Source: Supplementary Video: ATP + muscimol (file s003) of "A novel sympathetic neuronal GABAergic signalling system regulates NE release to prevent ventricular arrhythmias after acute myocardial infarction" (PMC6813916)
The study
The authors examine GABA signalling in the superior cervical ganglion (SCG), a sympathetic ganglion that innervates the heart, using rats with myocardial infarction and cultured SCG neurons.

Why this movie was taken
It is one of a set of calcium recordings under different drug combinations (ATP; ATP + muscimol; SR95531 + ATP + muscimol). Neurons from foetal rat SCG, on about day 7 of culture, were loaded with Fura-Red AM (red; excited at 488 nm, collected at 625-725 nm). With this dye, brighter means lower intracellular calcium and dimmer means higher. Muscimol (10 µM) is a GABA-A receptor agonist; ATP (10 µM) is used as a P2X7 receptor agonist. Single panel: the file opens on a transmitted-light view labelled with muscimol and ends on red fluorescence labelled muscimol + ATP. Pictures were taken every 1 min; the paper reports 0 and 20 min, but no clock or scale bar is visible in the frames shown.

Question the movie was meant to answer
How, if at all, does intracellular calcium in SCG neurons change over time when ATP and muscimol are both present?

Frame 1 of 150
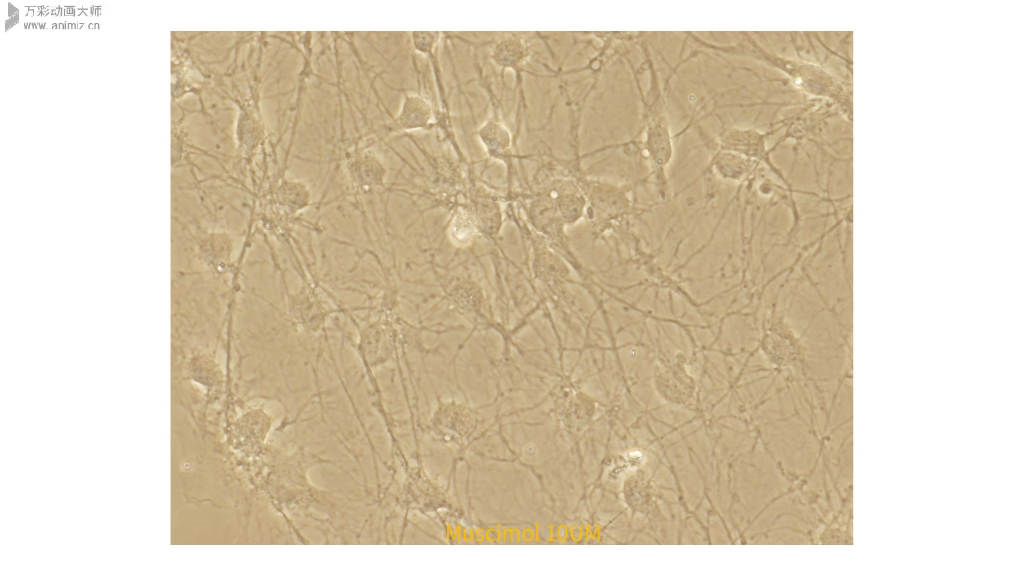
Sympathetic neurons from the foetal rat superior cervical ganglion have rebuilt a network in the dish after about a week. Their plump, granular cell bodies sit singly or in small clusters, and they send out long neurites that branch, cross and in places run together as bundles. Fine swellings along many neurites are probably varicosities, the sites where such neurons typically store and release noradrenaline, although beading can also signal stress. Most somata have intact outlines and connected processes, so the culture looks viable; a few bright, rounded bodies and granular clumps are probably dying cells or debris.

In the animal, these neurons drive the heart. The experiment sets two ligand-gated channels against each other. ATP, by opening P2X7, should admit sodium and calcium and depolarise the cell, recruiting voltage-gated calcium channels. Muscimol opens GABA-A chloride channels, which can shunt or hyperpolarise the neuron and limit that entry; but where internal chloride is high, as known in immature and many peripheral neurons, it can depolarise and add to it.

The label names muscimol alone, and this transmitted-light view shows only morphology. Resting calcium must await Fura-Red, in which a calcium rise would appear as dimming.

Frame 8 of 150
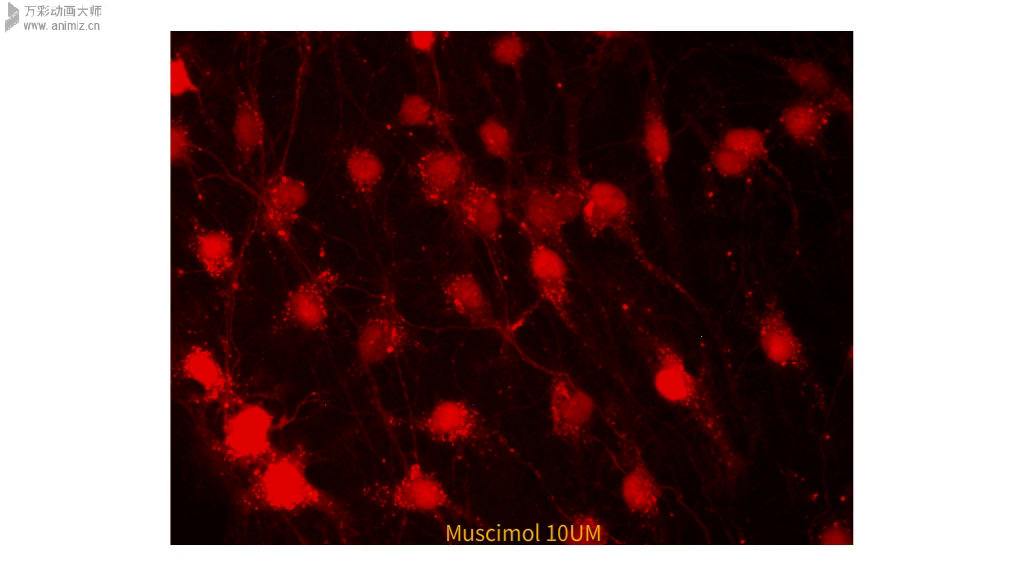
The neurons now give their first calcium readout, a baseline under the muscimol label rather than a response, because only the imaging mode has changed. The same somata seen in transmitted light hold Fura-Red, so their esterases have cleaved the AM ester and their membranes retain the dye, which supports viability. The refractile round body beside the central cluster shows little signal of its own, consistent with a dying cell or debris.

Brightness varies widely between somata, but with one excitation wavelength this mixes calcium with dye loading and cell thickness, so dimmer neurons need not have higher calcium. Each cell must be compared with itself. The brightest few look saturated and could hide a modest calcium rise.

Many somata have a smooth, bright core, perhaps the nucleus, surrounded by puncta. These are probably organelles that trapped dye, as AM dyes often allow, and may report cytosolic calcium poorly. Neurites are faint, probably because they contain little dye.

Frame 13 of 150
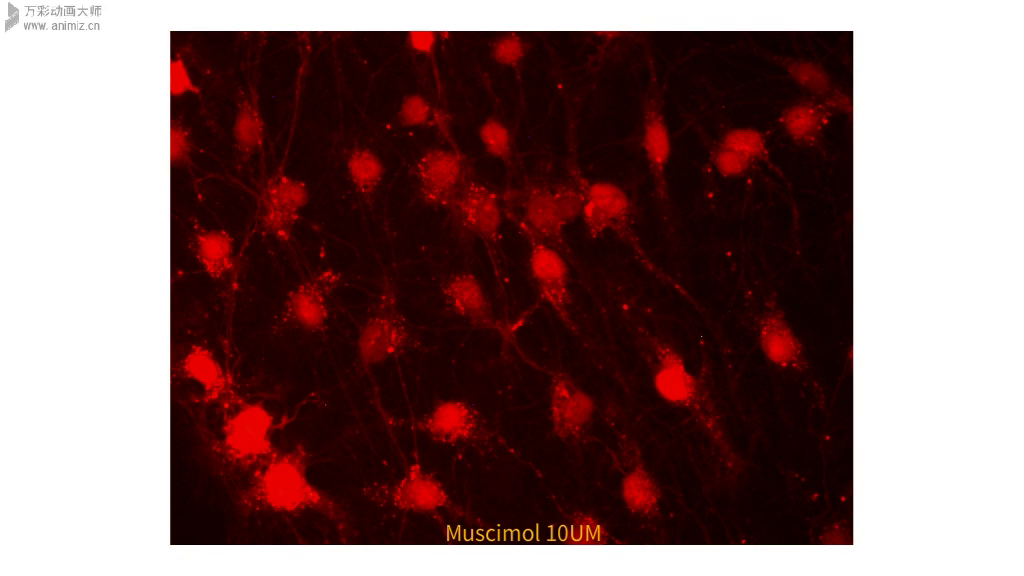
The neurons show no convincing calcium change while the label still names muscimol alone. Somata look slightly brighter, which in Fura-Red would nominally mean lower calcium, but the cell-free spaces and the apparently saturated somata brighten too. A shared shift like this is better explained by illumination, display or a fade in the edited video than by every neuron lowering its calcium together.

No soma stands out by dimming, so there is no sign of the sustained calcium rise expected if GABA-A channels were strongly depolarising these cells. A brief transient could fall between one-minute images, and the frames do not show when muscimol was added. Chloride shunting with little effect on resting calcium would fit, but so would a lack of response.

Somata and neurites hold their positions. The puncta around a few cells, including one in the upper left, are arranged slightly differently, probably through organelle movement or a small focus change.

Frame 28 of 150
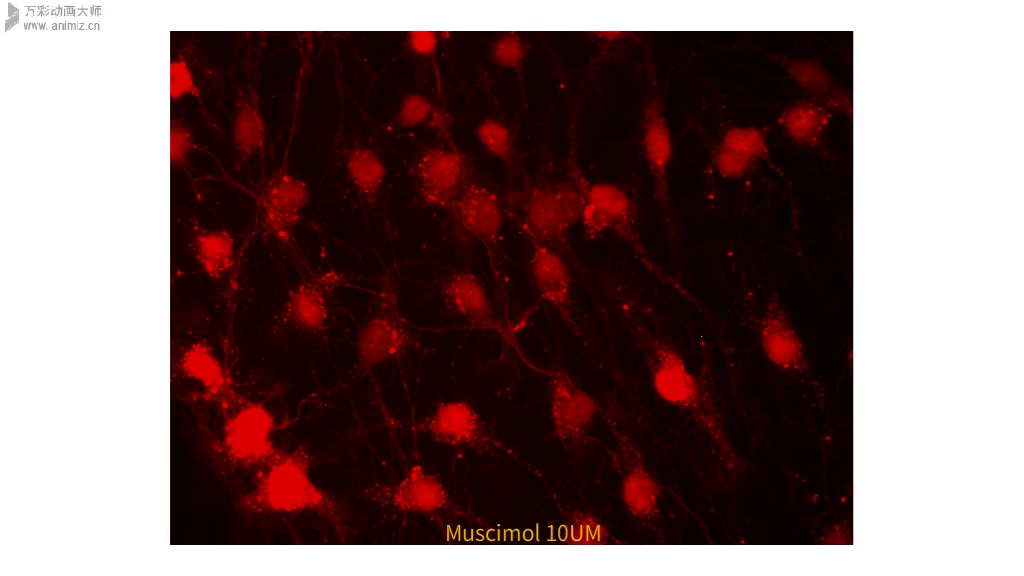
Several widely separated neurons now raise cytosolic calcium together and clear it, while the label still names muscimol alone. In one image the mid-left soma beside the long neurite bundle, two in the left half of the central group, the upper-right one and two or three others lose roughly a quarter to a half of their Fura-Red signal. In the next image they have regained it. The neuron near the right edge then dims by about 30% and recovers, and the soma just below the central cluster is dim now. Neighbours of the responding cells stay bright, so illumination or bleaching cannot explain this, although a slight dimming shared across the field is probably technical. Puncta stay bright as their somata dim, supporting the idea that trapped dye there reports cytosolic calcium poorly.

The grouped event suggests that these cells share a trigger, such as synaptic activity in the network or a brief muscimol-driven depolarisation; store release is also possible. Pumps and exchangers would restore the resting level. This weakens the earlier suggestion of little calcium effect, but without a drug-free baseline spontaneous activity cannot be separated from depolarisation by muscimol. Each rise spans a single image, so its true duration is unknown.

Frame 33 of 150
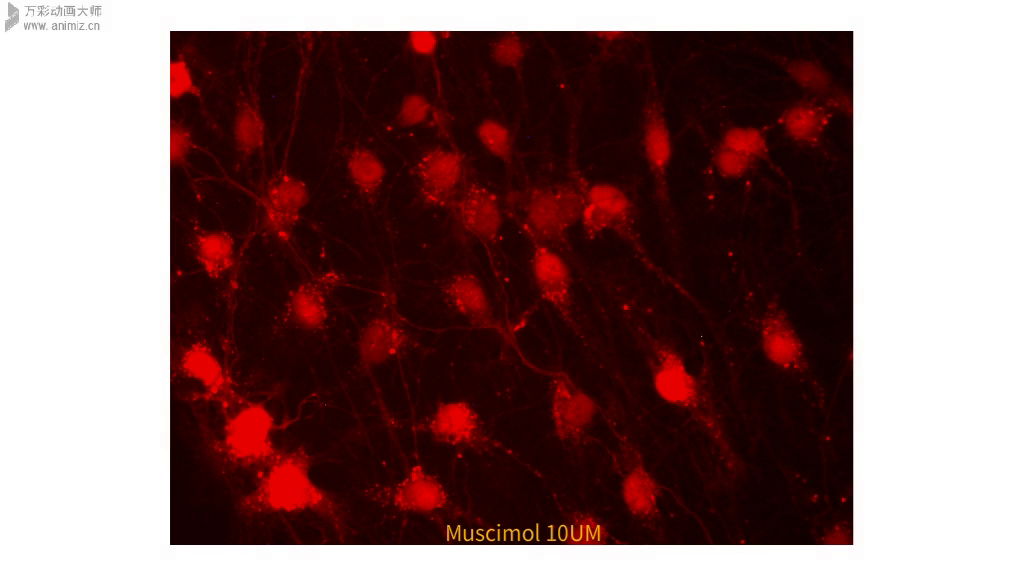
The neuron just below the central cluster is clearing the calcium it had raised, while another neuron, at the top of the field, raises its own. The first soma was still dim partway through the interval and is now clearly brighter, by more than the slight brightening shared with the cell-free spaces, which is probably technical. Its rise was therefore reversible, like those of the earlier responders, so lasting dye loss or membrane rupture is an unlikely cause of the dimming. Plasma-membrane calcium pumps, sodium-calcium exchange and uptake into ER or mitochondria probably share the clearance, once the source of calcium has closed or slowed.

The top soma loses about a quarter of its Fura-Red signal against that shared brightening, so its change is probably a real calcium rise. Several other somata stay dim without changing, which may only reflect low dye content. Under the muscimol label, this stretch shows single-cell events handed from one neuron to another, not a sustained rise across the population. Occasional spontaneous firing would fit this, as would brief muscimol-driven depolarisation in a subset of neurons; these frames cannot separate the two.

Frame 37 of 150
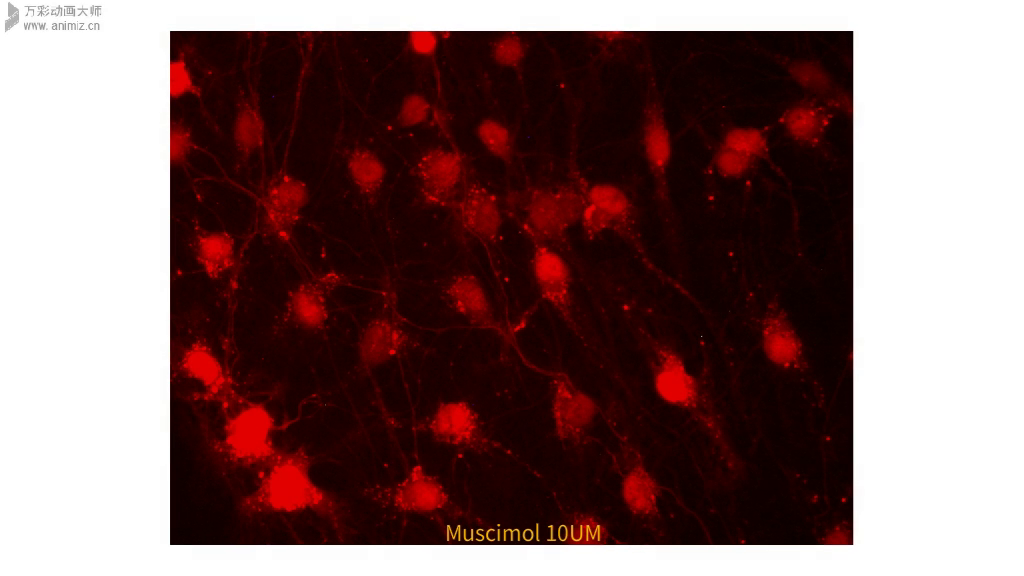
The top neuron now clears the calcium it had just raised, and the neuron below the central cluster completes its own recovery, while the label still names muscimol alone. Both somata gain Fura-Red signal although the rest of the network dims slightly. The slight dimming involves both somata and the dark spaces between them, so it is more likely a change in illumination, focus or video processing than a shared calcium rise. No soma shows a convincing new rise.

Both events have therefore ended within one or two images, as the earlier ones did: calcium extrusion and store uptake catch up once the source closes. This argues against muscimol driving a strong, sustained calcium load in these neurons, but so short a stretch cannot show whether GABA-A channels are actively suppressing firing or the cells are simply between spontaneous bursts.

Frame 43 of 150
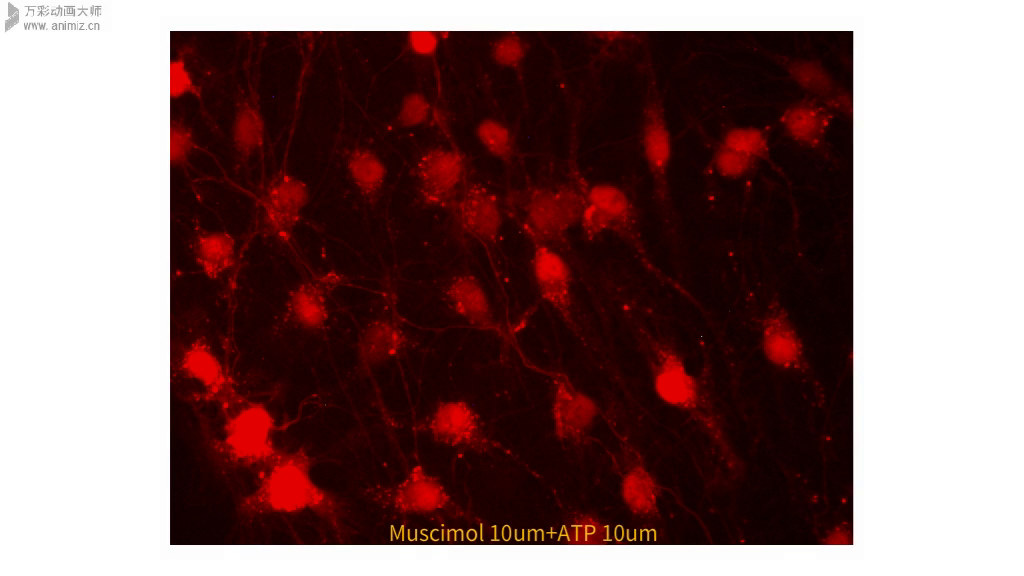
At least two neurons are probably raising cytosolic calcium in the last muscimol image, before any response to ATP can be read. The neuron left of centre and a neuron further left, with a dense skirt of puncta below its core, lose up to about a quarter of their diffuse Fura-Red signal, while the dark spaces brighten slightly. In both, the puncta persist, which supports a cytosolic change. Most other somata hold their level.

The label changes from muscimol alone to muscimol plus ATP over this same image, which does not itself change. The new label therefore probably announces the next stage, and the two dimmings belong with the scattered, cell-specific activity already seen under muscimol. Nothing here tests P2X7. In other preparations this receptor has unusually low ATP affinity, needing up to millimolar ATP for full activation (PMC10814008), so 10 µM may open few channels; higher-affinity P2X or P2Y receptors could also respond to ATP.

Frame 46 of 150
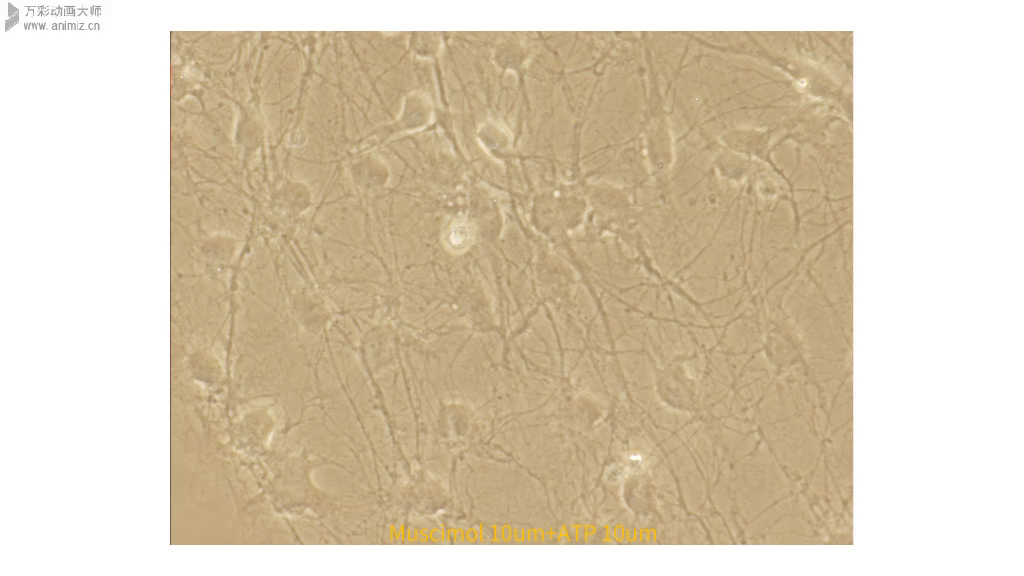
The neurons keep their form under the combined muscimol and ATP label, but their calcium is not being reported, because the view has returned to transmitted light. Loss of the Fura-Red signal here is a change of imaging mode, not a massive calcium rise. Somata sit where they did in fluorescence, with recognisable outlines and neurites still attached, and none shows obvious swelling, blebbing or neurite breakdown. The somata look smoother and less granular than in the opening view, most likely because the focus has changed. In other cells, strong, sustained P2X7 activation can cause blebbing and large-pore formation. Its absence would fit weak receptor opening at 10 µM ATP, too little exposure, or an image taken before ATP acted. The refractile bodies beside the central cluster and over a lower-right soma are probably dying cells or debris, not evidence of ATP toxicity.

This view probably marks the start of the ATP stage, so the next fluorescence image is the first that could show any effect of ATP on calcium.

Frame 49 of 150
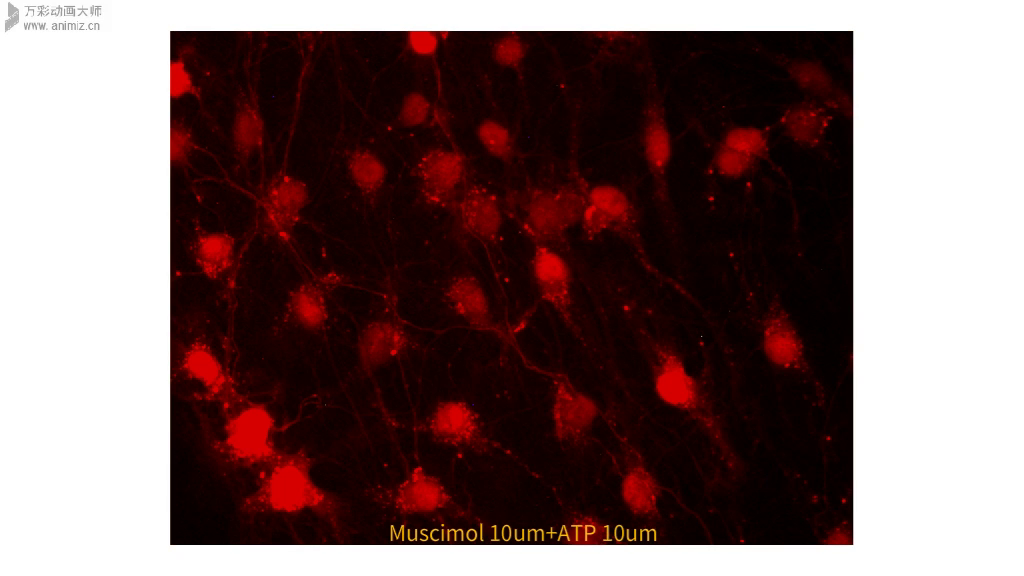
The neurons enter the combined muscimol and ATP recording with calcium readable again and no sign of a massive, shared rise. The return of Fura-Red signal after transmitted light is a change of imaging mode, so it cannot be read as calcium falling. Compared with the last muscimol image, most somata hold nearly the same diffuse signal, which argues against widespread membrane rupture. The neuron left of centre and the left neuron with the skirt of puncta have regained theirs, so their calcium has probably been cleared.

One soma near the upper-right corner has instead lost almost half of its signal, while the overlapping pair beside it has not, probably a single-cell calcium rise. This same neuron was among those that dimmed together earlier under muscimol, so ATP need not be the cause. This image is probably the starting reference for the ATP series, though no clock confirms how long ATP has been present. It therefore cannot yet show whether ATP opens P2X receptors or muscimol's chloride conductance limits the resulting calcium entry. The saturated cells at lower left could hide small rises.

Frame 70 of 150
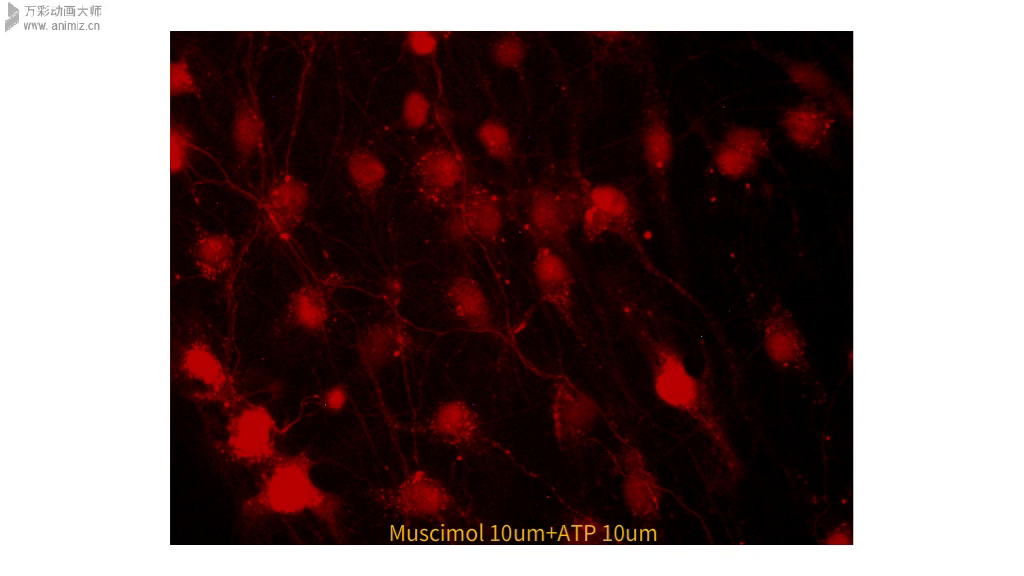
Most neurons raise cytosolic calcium almost together under muscimol and ATP, and many then clear it within the same interval. From the third image labelled ATP, Fura-Red falls by at least a quarter in about two thirds of the measurable somata, and to half or less in the right-edge and lower-right neurons. It stays low for three images; now many somata are near their starting level, while others, including the lower-right, right-edge and left-of-centre neurons, remain about 30-40% below it.

Two contrasts favour calcium over illumination. The dark spaces hold their level as the somata fall, and in the overlapping pair at upper right one soma loses half its signal while the one touching it barely changes. Saturated somata dim too and the field shifts slightly, so display and focus probably exaggerate the drop.

P2X or P2Y receptors could explain such a shared rise, with depolarisation opening voltage-gated calcium channels; unequal receptor expression would explain the spared cells. Muscimol has not prevented it. Disturbance from adding solution, suggested by small bodies that now drift past, is an alternative. Recovery with ATP still named argues against sustained, non-desensitising P2X7 entry in the cells that recover. Somata keep their dye and neurites, without visible collapse.

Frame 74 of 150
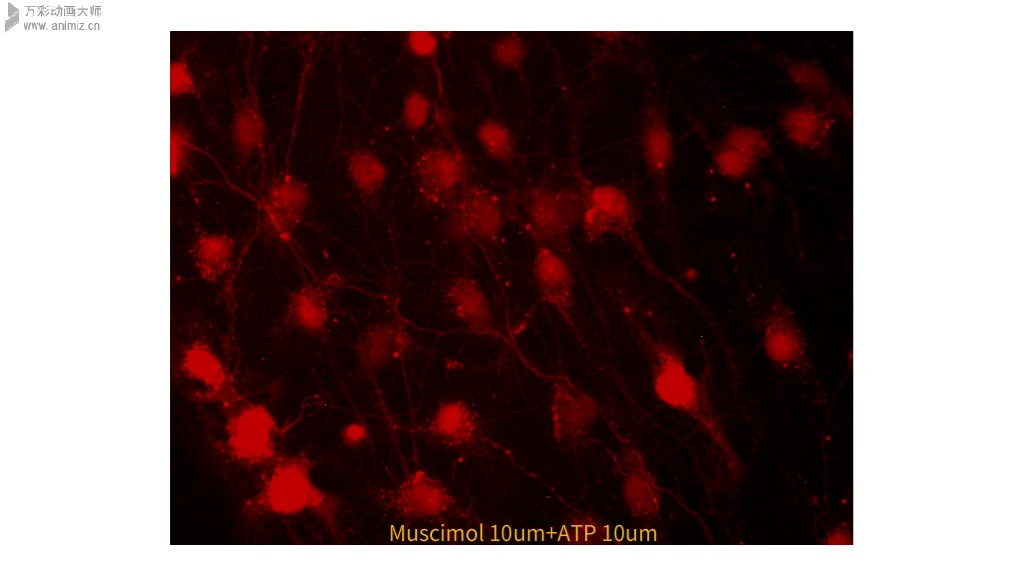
Three neurons clear more of the calcium they had raised with their neighbours under muscimol and ATP. The lower-centre soma ringed by puncta, the right-edge neuron and the left neuron with the skirt of puncta each regain Fura-Red signal well beyond the small brightening shared with the saturated somata and cell-free spaces. They are a step behind the cells that had already recovered, so clearance by pumps, exchangers and stores probably proceeds at different rates, or calcium entry ends at different times. The soma left of centre and the lower-right soma stay dim, which would fit a maintained calcium rise but also dye loss or a focus change.

No new cell clearly loads calcium, so the shared rise is ending although the label still names ATP. Desensitisation of rapidly desensitising P2X subtypes, breakdown of ATP or muscimol's chloride shunt could each close it down; P2X7 itself does not desensitise readily in other cells (PMC10814008).

Two small round bodies shift position while neighbouring somata and neurites stay put. The one beside the lower-left cluster leaves the tip of a curled neurite behind, which supports loosely attached cells or debris, not part of that neuron.

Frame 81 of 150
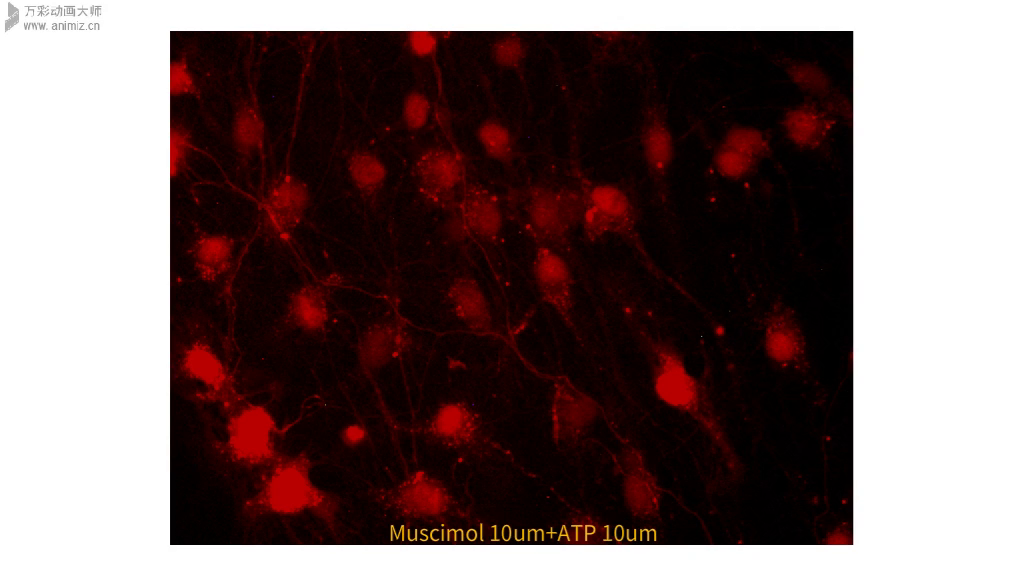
The neurons mostly hold their calcium near the levels reached after the shared rise under muscimol and ATP. Fura-Red dims slightly across the network, but the saturated somata and the dark spaces dim too, so illumination or display explains this better than a shared calcium rise. One soma between the mid-left neuron and the central cluster dims a little more than the rest and may have a small rise. The soma left of centre and the lower-right soma neither recover nor darken further relative to their neighbours. Their state is stable: either balanced calcium entry and extrusion, or lasting dye loss.

A P2X7-driven calcium overload should keep building while ATP remains, and none is visible after the first wave. Muscimol's chloride shunt could be limiting it, but weak P2X7 activation at 10 µM ATP predicts the same result.

The small round body right of the central cluster jumps about two soma widths, ending beside a neurite that stays in place. It moves too far for a crawling cell and looks too large for axonal cargo, so it is probably drifting debris or a detached cell.

